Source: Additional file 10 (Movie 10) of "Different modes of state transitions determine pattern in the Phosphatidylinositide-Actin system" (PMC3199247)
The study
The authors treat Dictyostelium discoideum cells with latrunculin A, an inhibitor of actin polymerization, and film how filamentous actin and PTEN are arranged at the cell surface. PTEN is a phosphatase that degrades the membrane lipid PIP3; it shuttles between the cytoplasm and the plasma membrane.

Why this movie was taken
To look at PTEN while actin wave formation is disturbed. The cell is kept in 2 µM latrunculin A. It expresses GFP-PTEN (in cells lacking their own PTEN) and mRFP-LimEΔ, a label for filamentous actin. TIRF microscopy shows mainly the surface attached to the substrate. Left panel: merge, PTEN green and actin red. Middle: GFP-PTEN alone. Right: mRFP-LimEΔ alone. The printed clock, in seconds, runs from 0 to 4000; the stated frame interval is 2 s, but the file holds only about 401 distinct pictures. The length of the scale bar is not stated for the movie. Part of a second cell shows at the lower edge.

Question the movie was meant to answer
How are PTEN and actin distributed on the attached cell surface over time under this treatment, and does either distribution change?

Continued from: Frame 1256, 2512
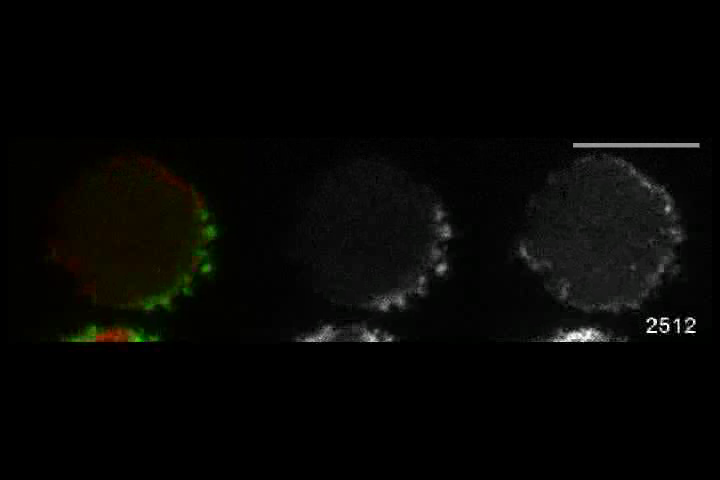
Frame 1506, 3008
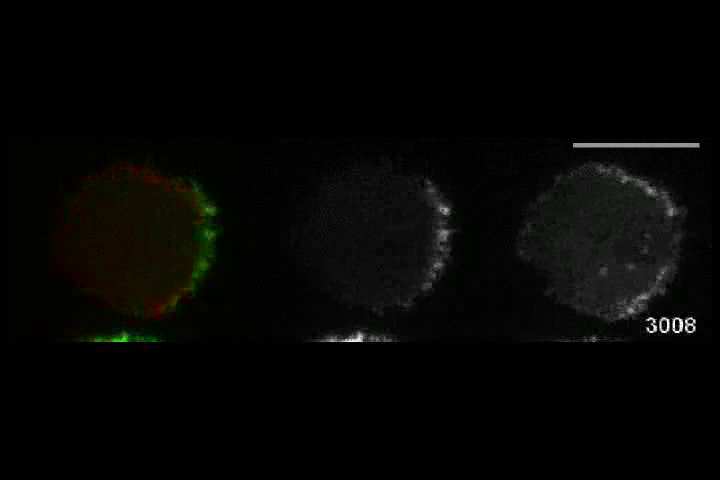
The main cell now swings PTEN from flank to flank, and more slowly than before. Almost no PTEN remains on the attached surface near 2560. As anticipated, the actin-bearing pocket on the opposite flank then gains a PTEN crescent by 2592, which spreads along a deeply notched margin by 2672. By 2760 that flank is empty and a new crescent sits on the first flank. It broadens over the neighbour-facing side and then the far side until, by 2928, only an inward-reaching pocket on the opposite flank stays open to the depleted centre. By 3008 release has left just a patchy rim.

The matching rim stages at 2512 and 3008 are about 500 s apart, against about 370 s in the early alternation, so the cycle keeps lengthening. Most of the added time lies in the first-flank domain, which lasts about 320 s between emptyings against about 180 s for the opposite one. PIP3 build-up or membrane recovery may have slowed.

At 2760, LimEΔ marks lobes on both sides of the new crescent, while the edge beneath it flattens, again linking PTEN arrival to actin loss and retraction. At 3008 LimEΔ lines newly vacated margin, without a wave across the attached surface.

The neighbour also alternates: PTEN-rich through 2760, LimEΔ-rich by 2848-2928, then PTEN-rich again.

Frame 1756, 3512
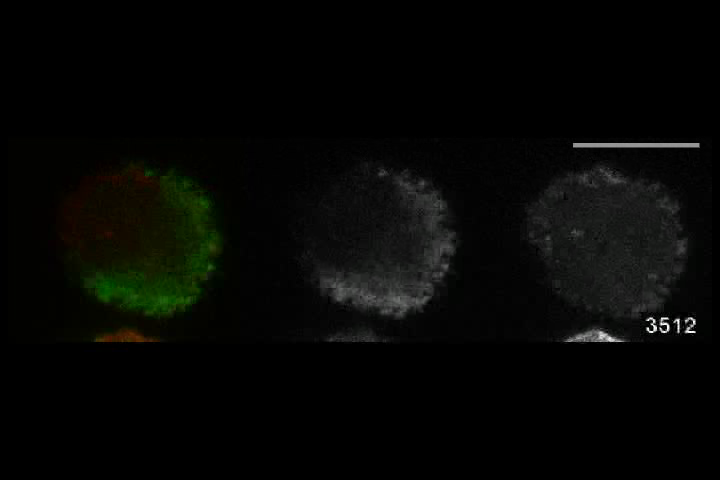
The main cell swings PTEN to the opposite flank and back, but the return domain then travels instead of emptying in place. The rim left on the first flank at 3008 disappears, and for about 50 s (3032-3080) almost no PTEN is visible on the attached membrane while LimEΔ still outlines the cell. A weak opposite-flank crescent follows at 3096, strong and jagged-edged by 3176 and almost gone by 3264. PTEN rebuilds on the first flank and toward the far side by 3344, then spreads both ways until a depleted area remains toward the opposite flank at 3424. That stage resembles 2928, about 500 s earlier, so the slower cycle persists. By 3512 the far side has released PTEN while the neighbour-facing side has gained it, so alternation and rotation are probably modes of the same oscillator.

The long PTEN-free pause suggests that the attached membrane waits in the PTEN-poor state before the next domain can start. LimEΔ lines the newly vacated first flank at 3032 and then weakens, dots the vacated opposite flank at 3264, and forms an isolated spot on PTEN-poor inner membrane at 3344.

The neighbour loses PTEN by 3344 and extends LimEΔ-rich membrane through 3512, so its phase differs from the main cell's.

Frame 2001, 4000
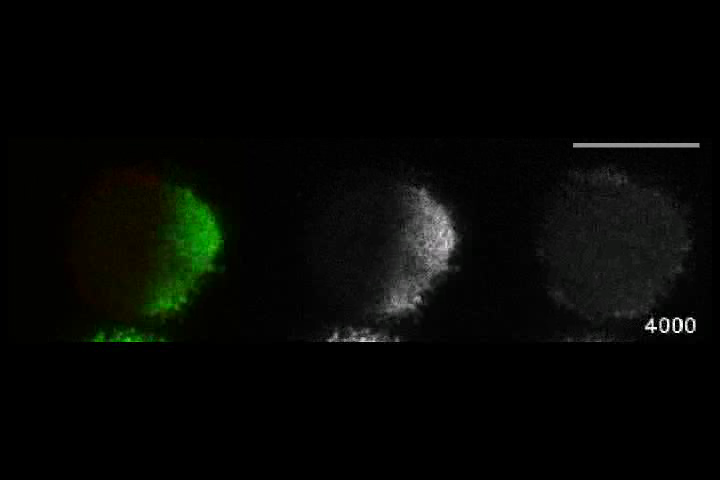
The main cell returns from travel to side-to-side alternation, and still does so as the record ends. The domain on the first flank and neighbour-facing side dwindles to faint rim patches by 3592. By 3672 a strong crescent occupies the opposite flank, within the membrane depleted at 3512, again as a refractory period would predict. It spreads along the margin by 3760, is patchy by 3840 and almost gone by 3904. New patches begin near the neighbour-facing end of the first flank at about 3904-3920 and become a broad crescent by 4000. First-flank domains therefore start near 3272 and 3912, so the cycle has slowed further, to about 640 s.

As the travelling domain retreats between 3536 and 3592, LimEΔ follows its trailing end from the far side down the flank; later it dots PTEN-free edge at 3760, more faintly than early in the record, from bleaching or further loss of actin. With no coherent actin wave across the attached surface, the PTEN oscillator probably does not need one. The new crescent is smooth at 3672 and jagged by 3760; at 4000 it is most jagged where binding began first, supporting delayed retraction.

The neighbour gains PTEN and loses LimEΔ by 3592, retracts by 3760, then stays PTEN-rich.

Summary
The attached membrane of this Dictyostelium cell works as an oscillator that keeps switching between PTEN-rich and PTEN-poor states. PTEN exchanges with the cytoplasm, so its domains probably move or reappear by binding at some sites and release at others. PIP3 is unlabelled here, but in latrunculin-treated cells it occupies the PTEN-poor domains and weakens PTEN binding (PMC6203803).

From 0 to about 850 s, the PTEN domain circled the margin in one direction, with a period of about 320-330 s. PTEN nearly left the surface at about 864 and 1056 s, and by 1400 s the pattern had become alternation between opposite sides, with a full cycle near 370 s. From about 2300 s cycles lengthened steadily, through about 450-550 s to about 640 s at the end, with a brief return to travel at 3424-3592 s. At each emptying the inner membrane cleared before the rim, and new domains began at the margin. The picture at 2000 s is blank and carries no biology.

LimEΔ showed no wave across the attached surface, but small marginal clusters travelled with the PTEN domain, just outside both its ends, and most of the margin lit up when PTEN was lowest. PTEN-rich margin lay about 7-8% of the cell radius further in than PTEN-poor margin and usually became jagged, consistent with retraction. The neighbour alternated too, with stronger LimEΔ.

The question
In the main cell PTEN forms one large domain, usually a marginal crescent that fades inward, and the rest of the attached surface is nearly free of it. Filamentous actin is reduced to a weak, even signal plus marginal clusters. Both distributions change: PTEN rotates (0, 392), then alternates (1592, 2008) and still does so near the end (4000), while actin clusters move with the ends of the PTEN domain, most clearly before 2000 s.

The movie answers this clearly for PTEN and partly for actin, whose LimEΔ signal is faint. PTEN patterns continue without a coherent actin wave across the surface. Whether the residual, travelling actin helps drive them is not shown, since there is no actin-free comparison here and only one complete cell; in other work, related waves continue under 5 µM latrunculin (PMC6203803, PMC6432713).

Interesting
1. The PTEN pattern changes from rotation to alternation and then slows progressively, mostly through longer-lasting domains on the first flank. One excitable system with two modes could do this as its recovery time lengthens; in other work, disconnected Ras waves with longer periods appear when PI3K or PTEN is missing (PMC6432713). I am confident of the change but not of its cause; drug exposure or illumination could contribute. Test: vary latrunculin dose and light, and image a PIP3 reporter together with PTEN.

2. During alternation new domains form within the pocket left PTEN-free when the last domain was widest, with little PTEN between (1560-1592, 1744-1768). This suggests a refractory period. I am confident of the position rule but not of the route: PTEN may bind anew, or spread over the edge from the free upper membrane, which TIRF does not show and which is continuous with attached PTEN in the study's three-dimensional recordings. Test: fast volumetric imaging with TIRF, single-molecule PTEN tracking, and local optogenetic PIP3 production at different phases.

3. At a given point on the margin, LimEΔ on average peaks about 8-16 s before PTEN arrives, then falls as the edge draws in over the next 8-16 s, and the edge becomes jagged over about 40 s. PTEN may remove support for residual actin, allowing retraction. The sequence is consistent on average, with exceptions at weak crescents; causation is uncertain. Test: recruit active or phosphatase-dead PTEN locally and measure edge position, with a myosin II marker to check for contraction.

